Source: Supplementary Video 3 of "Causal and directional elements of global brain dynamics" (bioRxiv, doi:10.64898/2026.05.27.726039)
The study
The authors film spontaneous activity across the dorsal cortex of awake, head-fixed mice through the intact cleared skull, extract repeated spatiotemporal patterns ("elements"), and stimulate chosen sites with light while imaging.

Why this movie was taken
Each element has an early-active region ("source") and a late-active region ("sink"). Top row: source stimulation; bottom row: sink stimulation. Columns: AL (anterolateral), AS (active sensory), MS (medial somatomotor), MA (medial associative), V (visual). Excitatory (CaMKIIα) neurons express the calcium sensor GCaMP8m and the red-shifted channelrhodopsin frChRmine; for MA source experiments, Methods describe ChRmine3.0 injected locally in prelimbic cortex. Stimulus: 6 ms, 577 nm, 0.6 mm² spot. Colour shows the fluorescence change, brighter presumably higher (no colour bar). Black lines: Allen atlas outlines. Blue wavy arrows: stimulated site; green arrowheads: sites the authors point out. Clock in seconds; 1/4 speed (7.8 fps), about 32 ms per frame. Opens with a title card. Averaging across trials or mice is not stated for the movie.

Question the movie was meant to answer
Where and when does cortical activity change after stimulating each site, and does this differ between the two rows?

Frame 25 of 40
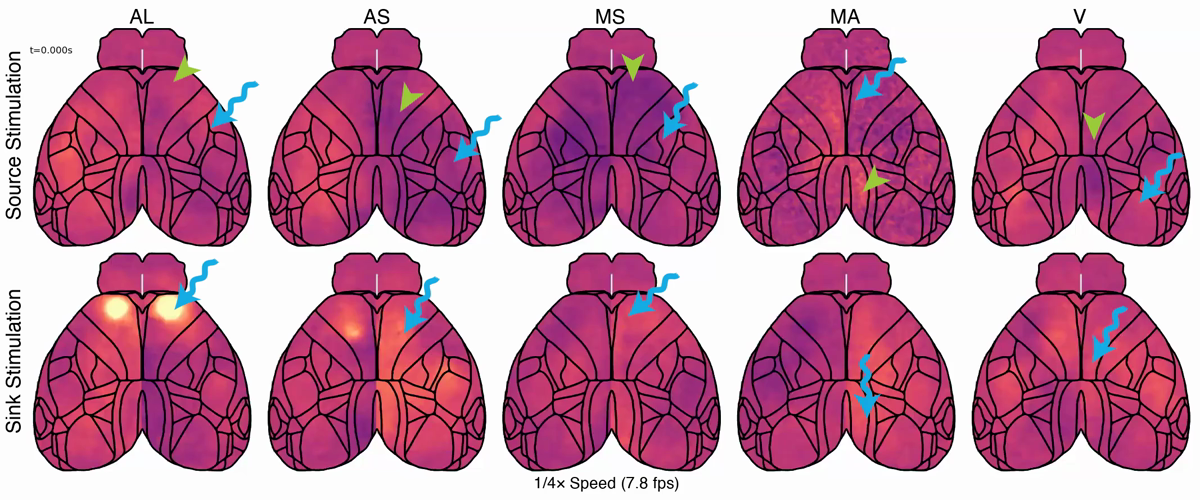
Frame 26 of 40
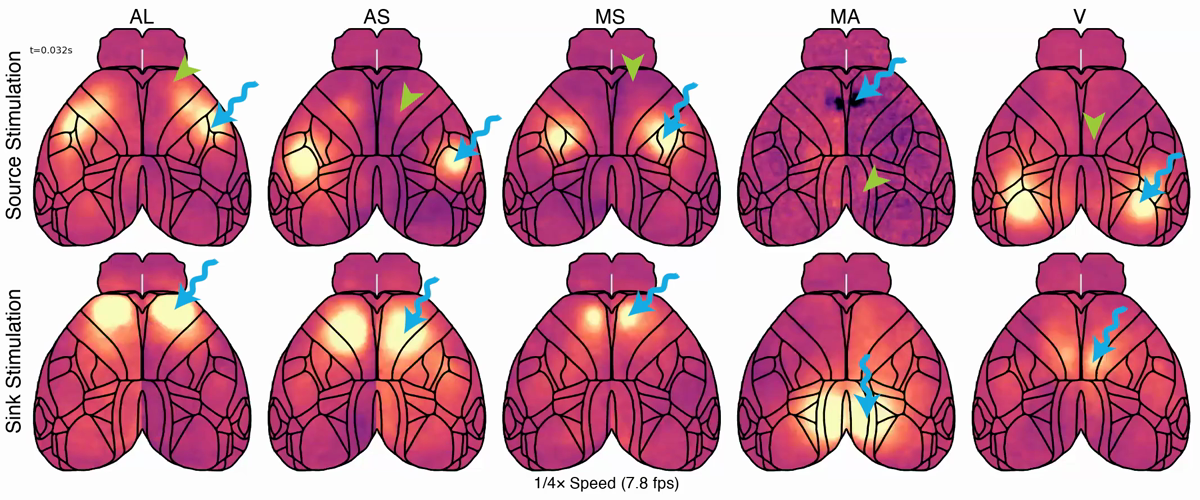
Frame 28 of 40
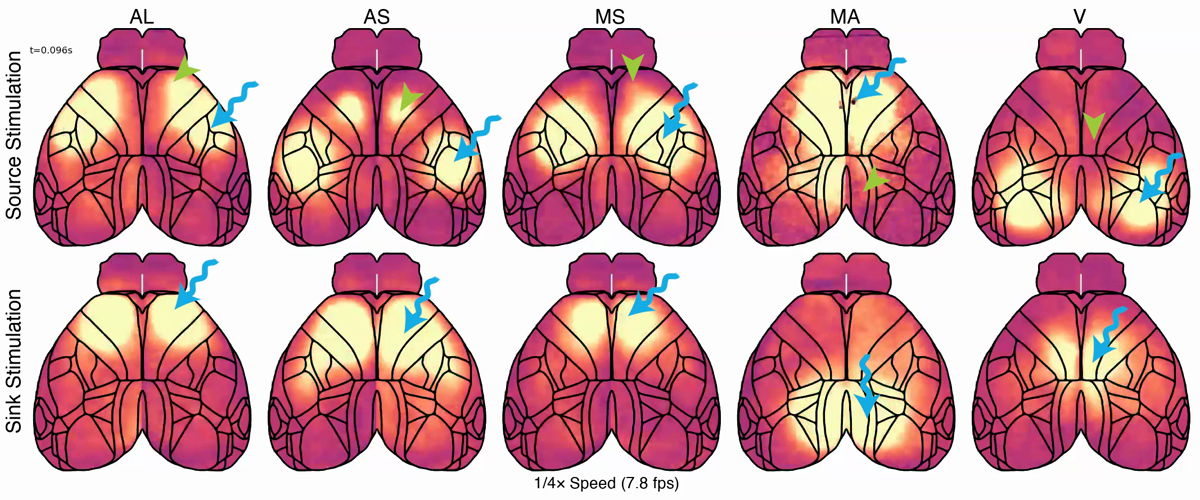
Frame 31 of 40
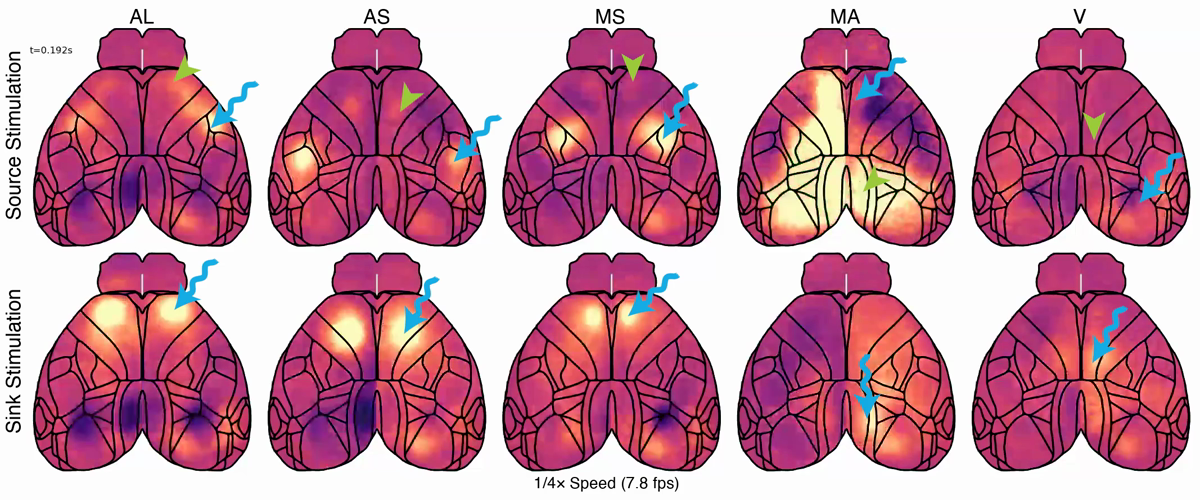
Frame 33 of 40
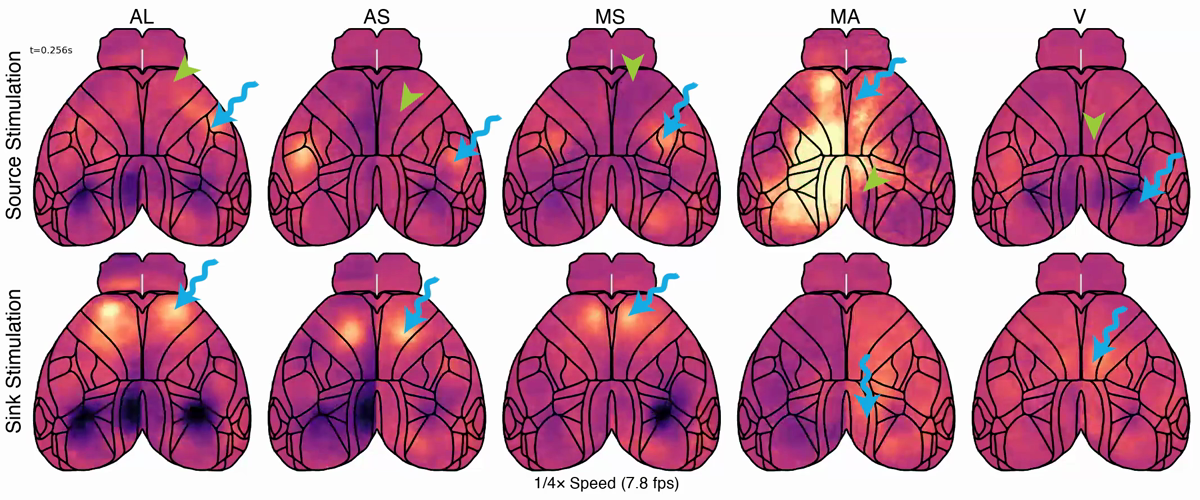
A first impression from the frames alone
The unmarked hemisphere responds as early as, or earlier and more strongly than, the marked site. Seen: in AS sink at 0 s a focus is present opposite the marked site with no equally clear partner at the site. AL sink already has two compact, nearly matched round foci. At 0.032 s the unmarked focus in AS source, V source and MS sink looks as large or larger than the marked one. Established: a callosal volley normally follows the driven site and is often weaker and less compact, although one 32 ms frame could hide the delay. Inference: light may have reached both hemispheres, perhaps sequentially with the unmarked side first. Otherwise callosal excitation is unusually strong, or the direct response is masked at the illuminated site. This bears on every claim about hemispheric spread in the movie.

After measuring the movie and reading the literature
Mirror responses probably reflect averaging left and right stimulation
The early bright spot opposite the marked stimulation site is really in the pixels, but it clearly leads in only one panel of the nine measured, and it most likely appears because the movie averages sessions in which the left or the right site was lit, whereas most single-mouse maps in the paper are one-sided.

What is untested comes first. No released file gives per-session maps sorted by lit side, and no single-mouse map exists for any sink, so the cause offered here is an inference.

When one patch of cortex is driven by light, its mirror patch should answer later and usually more weakly through the corpus callosum (established). In this movie both sides appear together, and the first reader suspected light on both.

Early bilateral foci are real: above within-panel noise on the left in 9 of 9 measured panels and on the right in 8. A lead of the unmarked side is seen in 1 of 9, AS sink at frame 25 (contrast 0.232 against 0.095). That difference fails a broad within-panel null (0.192) but passes a matched one, the same positions in nine other panels (at most 0.059). The unmarked spot is larger in 4 of 9 panels, the marked one in 4, and MS sink is equal. In AS and V source, where the unmarked spot is larger, local contrast favours the marked side. So the title's general claim does not hold.

The paper offers a likely reason. Four of five single-replicate source maps are one-sided, with the target left for AS and V and right for AL and MS; averaged vS1 data agree. Group maps are near-symmetric with a site marked in both hemispheres, and Methods define mirrored sites and score only the stimulated hemisphere. I infer that the movie pools left-lit and right-lit sessions unflipped.

In MA source, dark patches flank the midline at mirror positions one frame before the response. They recur in the n=8 mean, while one is visible in the single replicate. If these are laser footprints, both sides were lit across sessions; the arrow may hide a second patch in the replicate.

Several facts do not fit neatly. The MA replicate responds on both sides. The n=15 dAC mean is one-sided, so pooling is not universal. MA sink has one replicate per mouse yet is bilateral. Same-trial bilateral light and strong callosal drive therefore stay open for sinks. Homotopic responses after one-sided light are known and probably add to the symmetry.

Videos 2 and 4 hold no stimulation, so repetition is not testable. The reader is probably half right: both sides lit, but in different sessions. This movie should not be used to judge interhemispheric spread; the paper's similarity score, masked to the stimulated hemisphere, does not rest on it.

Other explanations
1. Both sites lit in the same trial, about 12%. For: Fig. 2f marks both, a DMD could project both, MA patches are paired. Against: Fig. 2c and 4 of 5 rows of Fig. 2e are one-sided; one ROI in Methods. Not excluded for sinks.

2. Sequential light, unmarked side first, about 1%. Against: a single 6 ms pulse from a DMD, not a galvo; the unmarked side leads in only 1 of 9 panels.

3. Strong callosal drive as main cause, about 8%. For: a weaker homotopic response is reported and seen; contralateral projections are clear in the Allen maps, especially frontal sinks. Against: single-mouse source mirrors are dim. It would not by itself make the mirror lead. Untested for sinks; it probably contributes.

4. Direct response masked at the lit site, about 2%. Against: the target is the brightest place in single-mouse source maps. A dark transient does occur at the MA site, but no comparable dark spot was found in the other nine panels.

5. Spontaneous bilateral activity, about 2%. For: spontaneous elements are symmetric. Against: 25-trial averages are mostly one-sided.

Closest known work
Source preprint (read): Fig. 2f already shows near-symmetric group maps with both sites marked; Fig. 2c describes frequent homotopic recruitment.

PMC6481064 (opened, passages): left M1 stimulation with calcium imaging of the right hemisphere in anaesthetised mice; the homotopic area responds first on that side, under 80 ms. Same: homotopic calcium response. Differs: the driven side is hidden, so relative lead or strength cannot be compared.

PMC3622058 (opened, passages): review of optogenetic mapping; the passages mention callosal mapping, none a leading mirror site.

PMC9539969 (listing only): transcallosal potentials after right M1 light in rats.

Left as new: only the unexplained left lead in 1 of 9 panels, which a pooling or alignment difference would explain.

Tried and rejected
- My first draft called the AS sink lead above noise; the within-panel null (0.192) does not support that. A matched-position null was then run and does (0.137 vs at most 0.059).
- Area without a symmetric mask: biased by arrows; replaced by a check.
- Ranking sides after frame 26: saturated.
- Dark-spot search in the other nine panels: none found (0.2 percentile at least 0.34, against 0.10 in MA source), so the footprint argument rests on one panel.
- n about 2N as proof of left plus right sessions: fits only some sets, so it is not relied on.
- Videos 2 and 4 as repeats: no stimulation.
- Could not run: numeric comparison of Fig. 2e/2f pixels with the movie, because the sandbox holds only movies; the comparison is by eye.

